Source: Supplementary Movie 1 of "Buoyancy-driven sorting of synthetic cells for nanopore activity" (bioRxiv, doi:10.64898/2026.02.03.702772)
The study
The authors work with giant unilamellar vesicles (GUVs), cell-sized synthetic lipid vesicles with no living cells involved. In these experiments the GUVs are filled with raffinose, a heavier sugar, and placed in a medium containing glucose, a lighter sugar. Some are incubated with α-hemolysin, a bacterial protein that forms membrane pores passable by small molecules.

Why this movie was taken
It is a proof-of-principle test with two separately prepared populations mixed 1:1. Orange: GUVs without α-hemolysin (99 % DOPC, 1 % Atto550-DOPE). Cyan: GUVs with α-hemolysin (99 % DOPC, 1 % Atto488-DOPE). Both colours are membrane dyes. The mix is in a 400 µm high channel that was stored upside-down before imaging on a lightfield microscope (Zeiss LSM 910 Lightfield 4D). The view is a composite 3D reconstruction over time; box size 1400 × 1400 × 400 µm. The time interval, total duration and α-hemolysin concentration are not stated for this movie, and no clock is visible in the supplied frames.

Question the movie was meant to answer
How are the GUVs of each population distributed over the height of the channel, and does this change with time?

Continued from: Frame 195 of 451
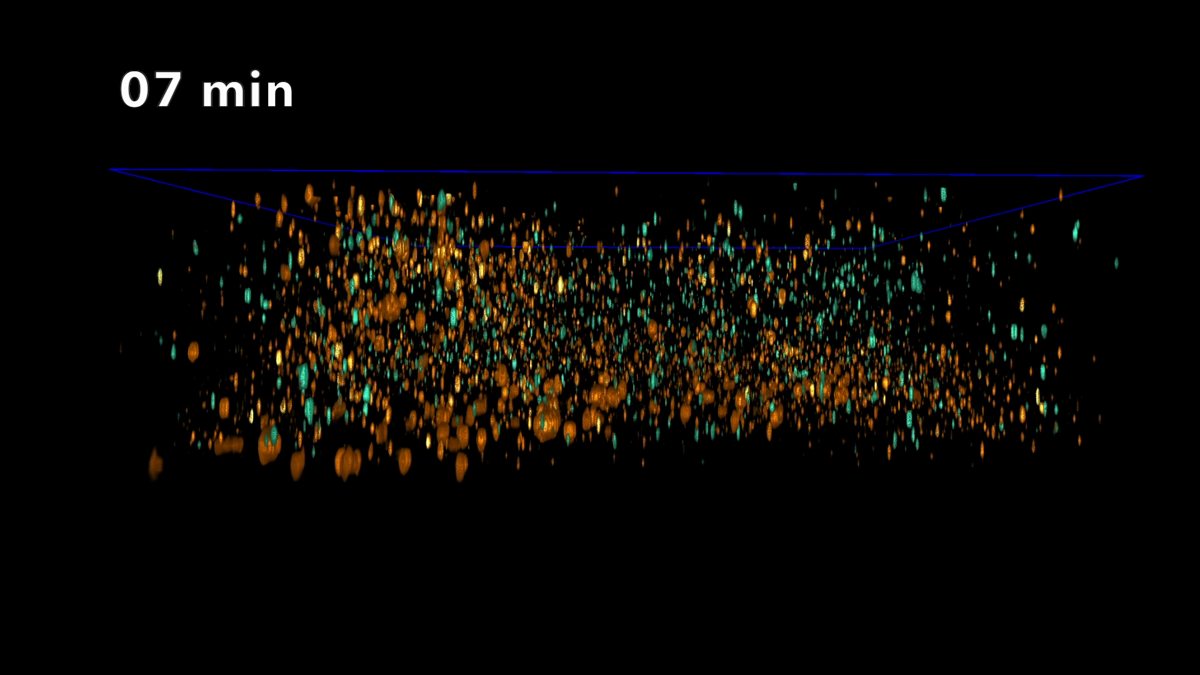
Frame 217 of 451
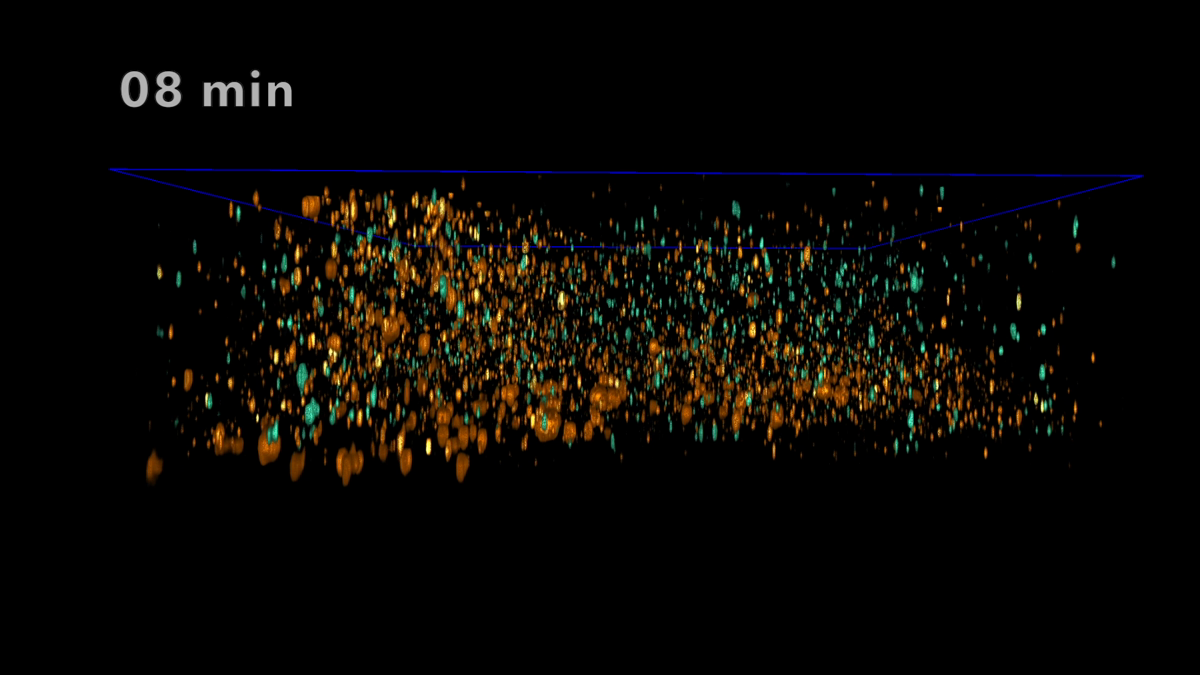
Sealed GUVs keep falling, while treated ones hold their height or go on rising slightly. The clump and its single pore-free neighbour descend by about the same distance. Two α-hemolysin-treated GUVs beside them drift upward by roughly a quarter as much, a small but steady shift. Sinking vesicles must displace fluid upward, so this backflow could carry neighbours whose pores have let the sugars equilibrate. Slight buoyancy or convection could do the same.

The clump's outline narrows as it falls, which suggests that its members settle at similar rates rather than adhering firmly.

Near the channel edge, a pore-free GUV drops to the level of the settled vesicles, though depth hides whether it has landed, and another follows well above it. The two large treated GUVs higher up stay put; the lower one looks bulkier, probably because a neighbour overlaps it. A large sealed vesicle is becoming visible just below the ceiling, so supply from above continues at 08 min.

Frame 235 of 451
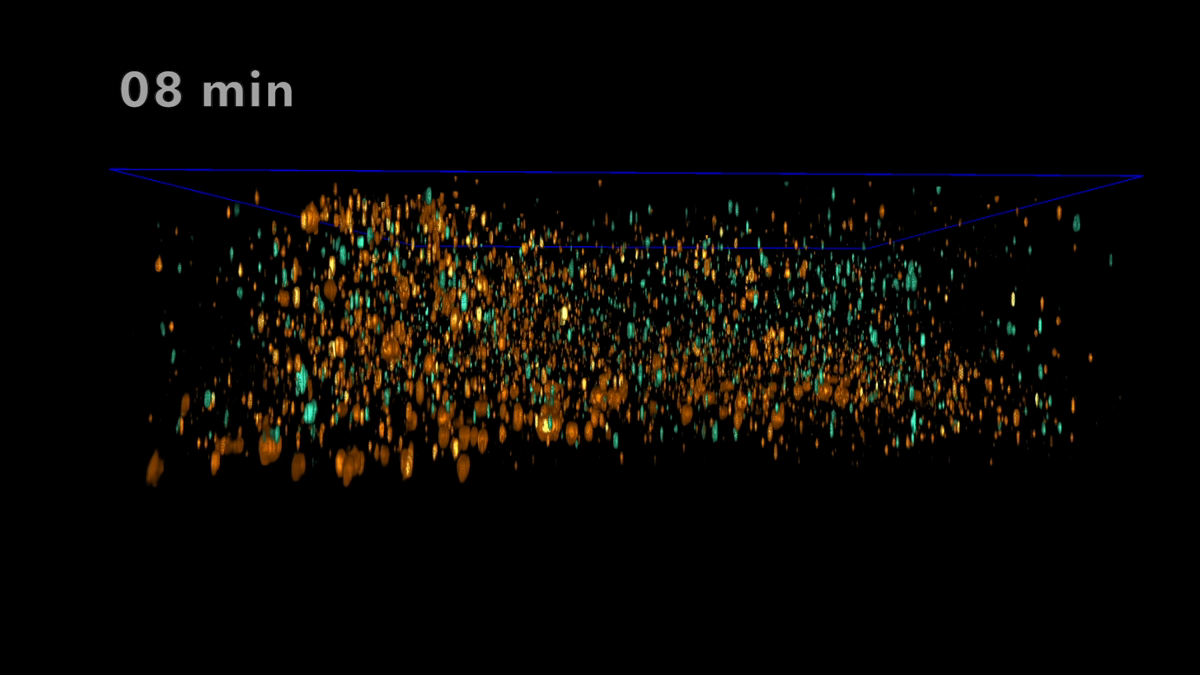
Retained raffinose keeps pulling the sealed GUVs down, while treated ones show almost no net weight. The large pore-free GUV that was appearing below the ceiling is now fully in view and sinking, and the clump and its single neighbour descend together. The two α-hemolysin-treated GUVs beside them keep rising, by less than half the clump's fall. A treated GUV high on the opposite side of the channel also creeps upward, and across the suspension more than half of the treated GUVs that can be followed rise, so the clump's local backflow cannot explain every rise. Channel-wide return flow or slight buoyancy is possible, although the low treated pair simply holds its height.

At the edge, the following pore-free GUV passes from above a smaller treated vesicle to slightly below it, while the treated one holds its height. The pore-free GUV that had reached the level of the settled vesicles drops further, so it is passing them at another depth and has not yet landed. Sealed GUVs still crowd below the ceiling at 08 min, so sorting continues.

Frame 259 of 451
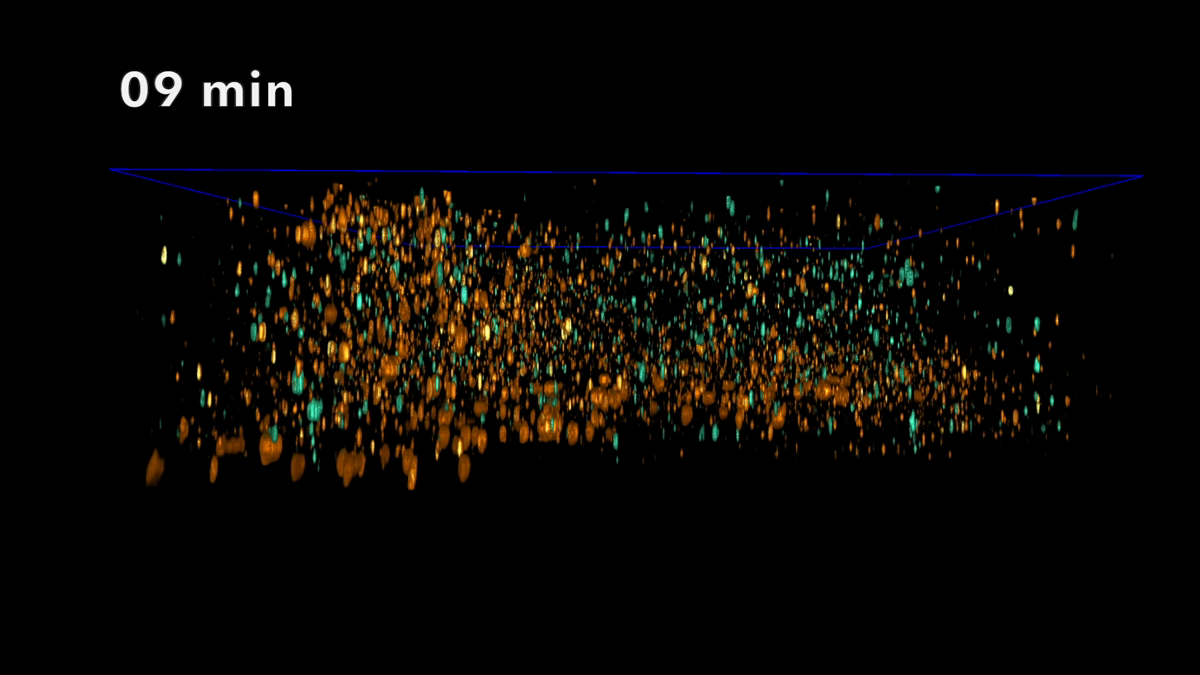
Sealed GUVs keep falling under their raffinose, while pored neighbours in the same fluid stay up. In the crowded upper channel, a large pore-free GUV starts just below and beside an α-hemolysin-treated GUV and sinks away from it, while the treated one rises by about a third as much. The pore-free clump also descends steadily. The low treated pair neither lands nor climbs, and its members drift slightly apart sideways, so gentle fluid motion now moves them about as much as their own weight does, as expected once sugars have equilibrated.

Bright vesicles at opposite edges of the channel also creep upward. Both carry Atto550 together with Atto488, so they probably share the treated population's lack of weight, and their rise does not show sealed GUVs losing cargo. Many small treated GUVs rise at a similar slow rate, which fits weak upward flow or slight buoyancy.

On the floor, the vesicle that was still dropping comes to rest soon after the change to 09 min. The large sealed GUV below the ceiling sinks more slowly than the clump, and others remain around it, so sorting is still incomplete.

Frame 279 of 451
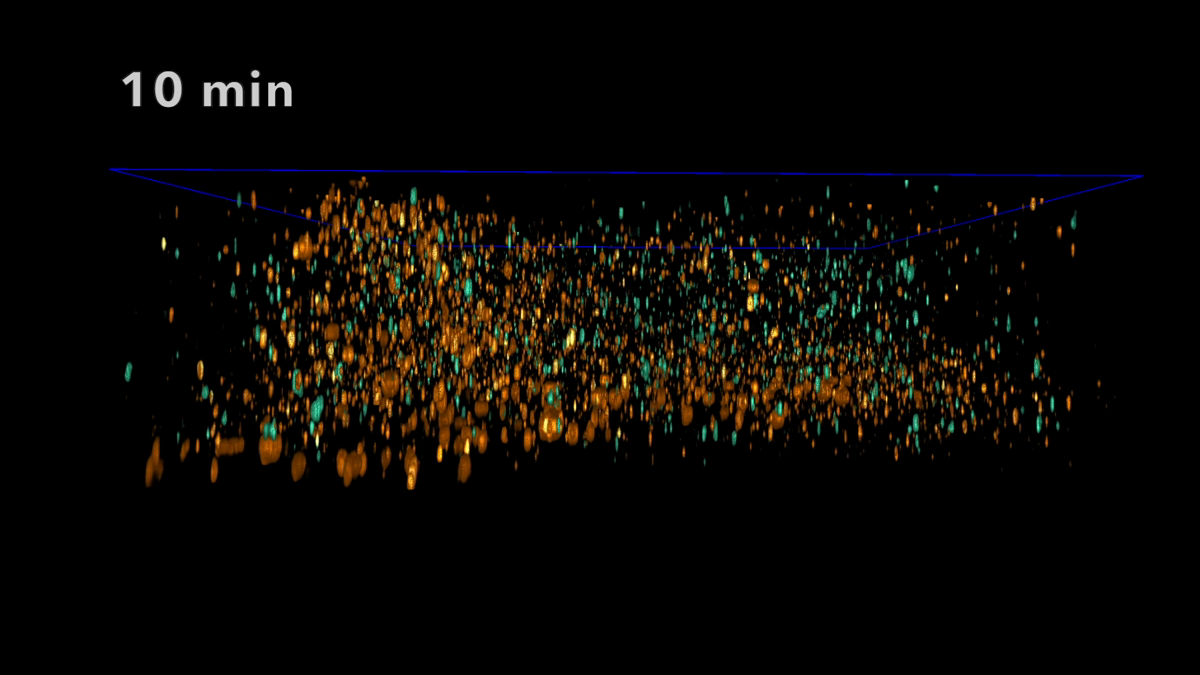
Retained raffinose is still pulling the sealed GUVs down. The large pore-free vesicle below the ceiling, which had been lagging, now sinks at nearly the clump's rate, perhaps because it has left its most crowded surroundings. Near them, one α-hemolysin-treated GUV rises by roughly a third of the clump's fall and another rises less. The low treated pair stays put.

The vesicle carrying both dyes at the crowded edge rises again, by more than half as far as the clump sinks, while its counterpart at the opposite edge now stays level. Such differences between vesicles with little excess weight point to uneven local flow, though slight differences in buoyancy could look the same. A treated GUV also appears at the outer edge by 10 min, probably carried in sideways.

On the floor, settled GUVs stay fixed while a pore-free vesicle near the edge drops to about their level; whether it has landed is unclear. Treated GUVs remain prominent above the lower pore-free band, but sealed ones still crowd the ceiling on one side, so sorting is unfinished.

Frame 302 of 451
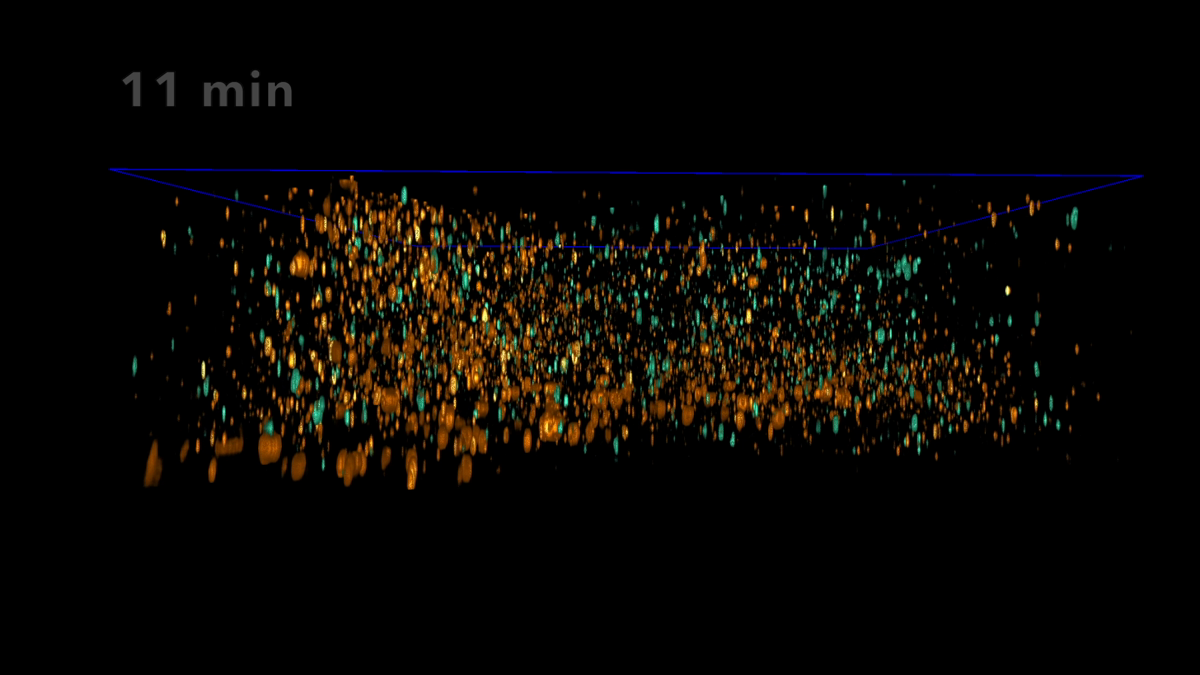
Weight from trapped raffinose still separates the populations. The large pore-free GUV below the ceiling and the clump lower down sink steadily by about the same distance, so the former no longer lags. Among them, one large α-hemolysin-treated GUV rises by roughly a third as much. Of the low treated pair, the upper member holds its height and the lower sinks only slightly, as near-neutral vesicles should.

Not all treated GUVs escape sinking: one in the upper crowd, close beside a pore-free vesicle, falls more than half as far as the sealed ones. It may have exchanged its sugars incompletely, or be dragged down by its neighbour.

The vesicle carrying both dyes at the crowded edge rises slightly again, the one at the opposite edge stays level, and a treated GUV at the crowded edge drifts inward and up. This still fits gentle, uneven circulation, though slight buoyancy remains possible. Settled sealed GUVs stay fixed, but many others remain below the ceiling on the crowded side at 11 min, so sorting continues.

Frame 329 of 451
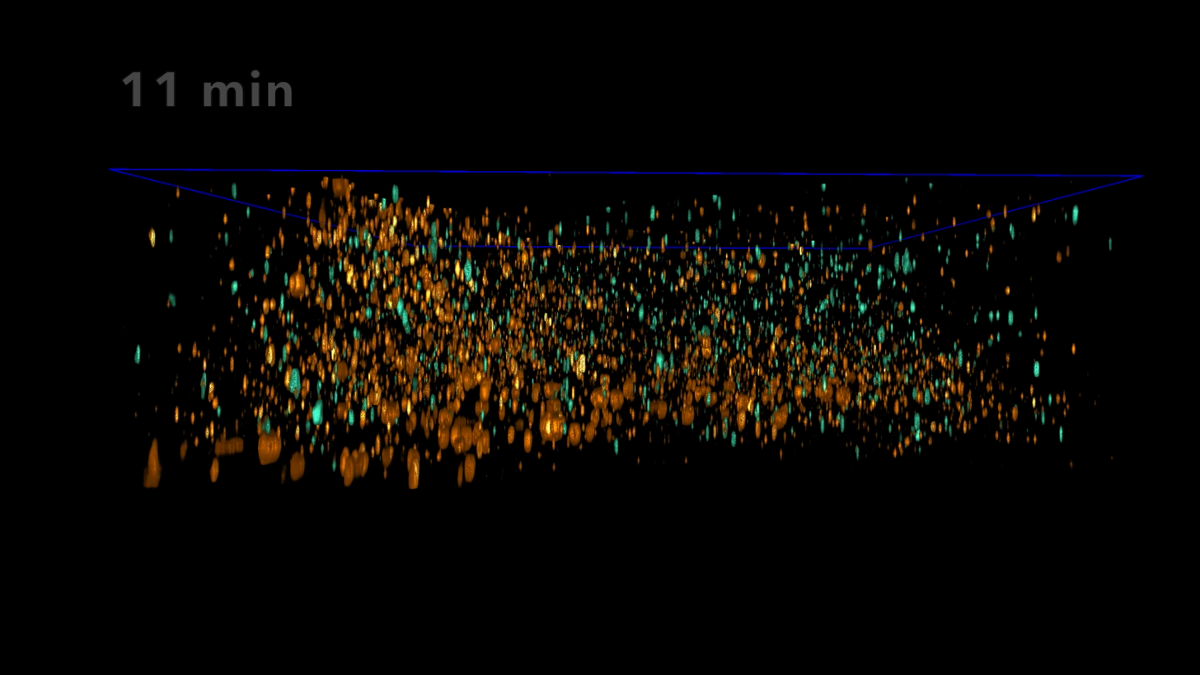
Sealed GUVs are still sinking under retained raffinose, although this late in the movie the motion looks unchanged in kind. The large pore-free GUV below the ceiling falls steadily, and a smaller-looking sealed one beneath it drops about as far, while settled vesicles stay fixed.

Treated GUVs again behave as nearly weightless, but not identically. Both members of the low pair hold their height, and two others in the upper crowd rise by about a third to a half of the sealed vesicles' fall. The treated GUV that was sinking keeps descending, by about two-thirds as much, until it appears to meet another treated vesicle that has barely moved. Such spread probably reflects unequal sugar exchange, perhaps from variable pore numbers, plus local flow.

The vesicle carrying both dyes at the crowded edge now drifts outward with little further rise, while a treated GUV near that edge climbs. Different depths or slightly different buoyancy could explain this. Pore-free GUVs still crowd the ceiling on one side at 11 min, so sorting remains incomplete.

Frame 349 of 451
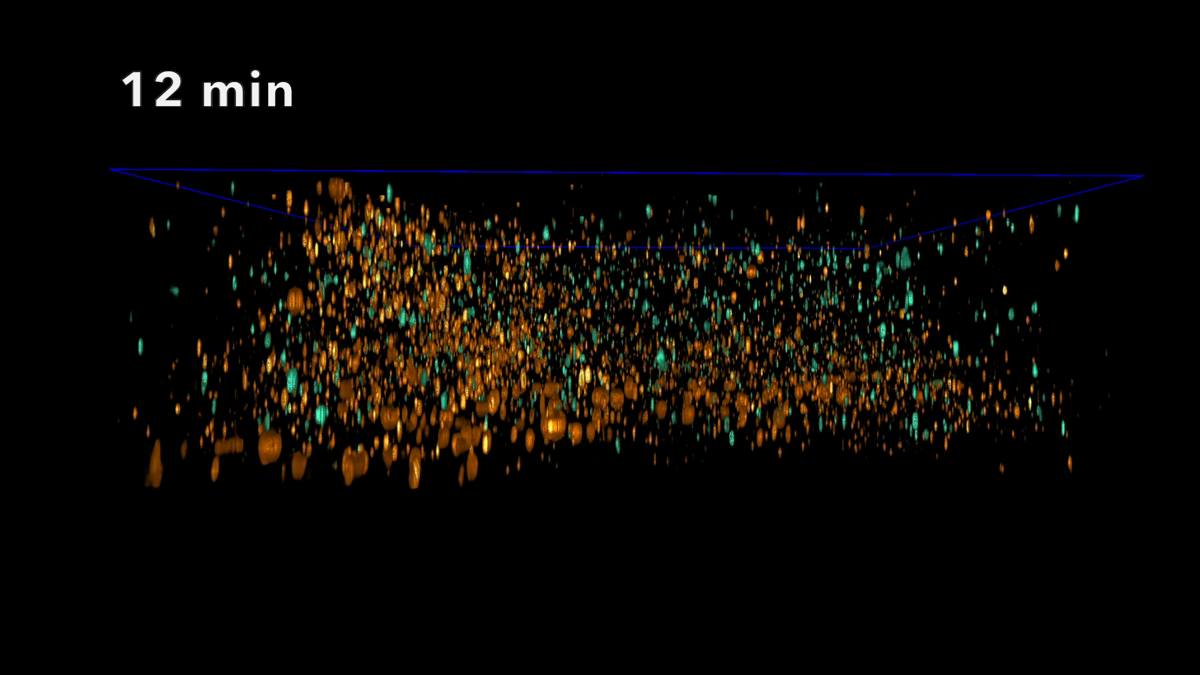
Retained raffinose still drives the sealed GUVs down, at an apparently unchanged pace. The large pore-free GUV below the ceiling sinks steadily, and a dimmer sealed one lower down falls about as far. Large vesicles already on the floor stay fixed.

The α-hemolysin-treated GUVs again spread around zero net weight. Both members of the low pair hold their height, and so does one treated GUV in the upper crowd. Its neighbour climbs by about half the large sealed vesicle's fall, while several treated GUVs near the edge rise by a similar or smaller amount.

The two treated GUVs that seemed to meet do not stay stacked. The upper one sinks a little further and ends beside the lower, which barely moves. They may simply pass at different depths, so I cannot claim contact or fusion.

Small pore-free GUVs still crowd the upper channel on one side at 12 min. Their slow descent probably limits sorting now, since small radius sharply reduces settling speed even with full cargo.

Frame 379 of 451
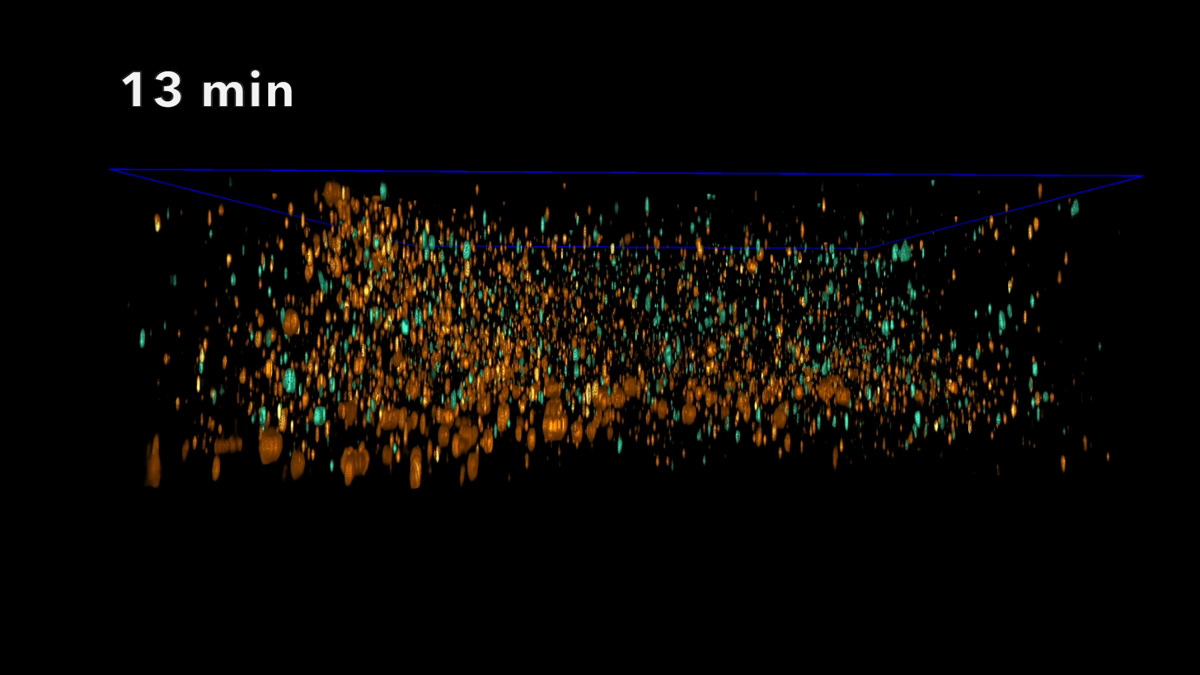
Retained raffinose keeps pulling the sealed GUVs down at a steady pace. The large pore-free GUV on the crowded side sinks by roughly three-quarters of its own apparent height, and the dimmer one lower down falls about as far, approaching the level of the settled vesicles, though depth hides whether it will land among them. GUVs already on the floor stay fixed.

The two α-hemolysin-treated GUVs that had come to lie side by side now part: one keeps sinking, by about half the large sealed vesicle's fall, while the other stays near its old height. They therefore neither fused nor adhered, and the sinker probably retains more sugar contrast than its companion. Elsewhere, both members of the low treated pair hold their height, and one upper treated GUV climbs by more than half the sealed fall while its neighbour stays level, still fitting near-neutral density plus weak upward flow or slight buoyancy.

Small pore-free GUVs remain abundant high in the channel at 13 min, so sorting is unfinished.

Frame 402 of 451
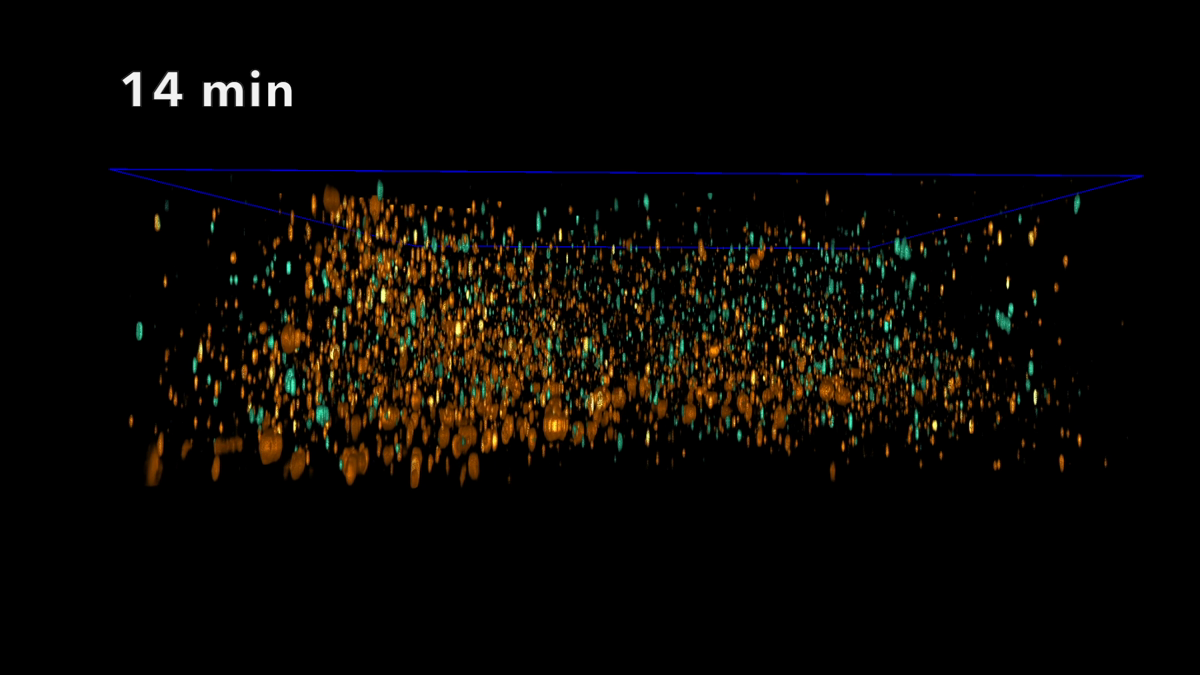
Sealed GUVs keep sinking because they still hold their raffinose, and 14 min into the sorting the contrast is unchanged. The large pore-free GUV on the crowded side descends steadily at about its earlier pace, by roughly two-thirds of its own apparent height. The two treated GUVs below it hold their positions, so it is now closing on the upper one. A large sealed vesicle near the ceiling also sinks, about half as far, while those already on the floor stay fixed.

Several other treated GUVs, high in the crowd and at both edges of the suspension, creep upward by up to about half the large sealed vesicle's fall. This fits pores having removed most of the sugar contrast, with weak return flow or slight buoyancy doing the lifting. Near one edge, two treated GUVs overlap in view, but depth hides whether they touch.

Treated vesicles remain prominent above the lower pore-free band, yet small sealed GUVs still fill the upper crowded side, so sorting is incomplete.

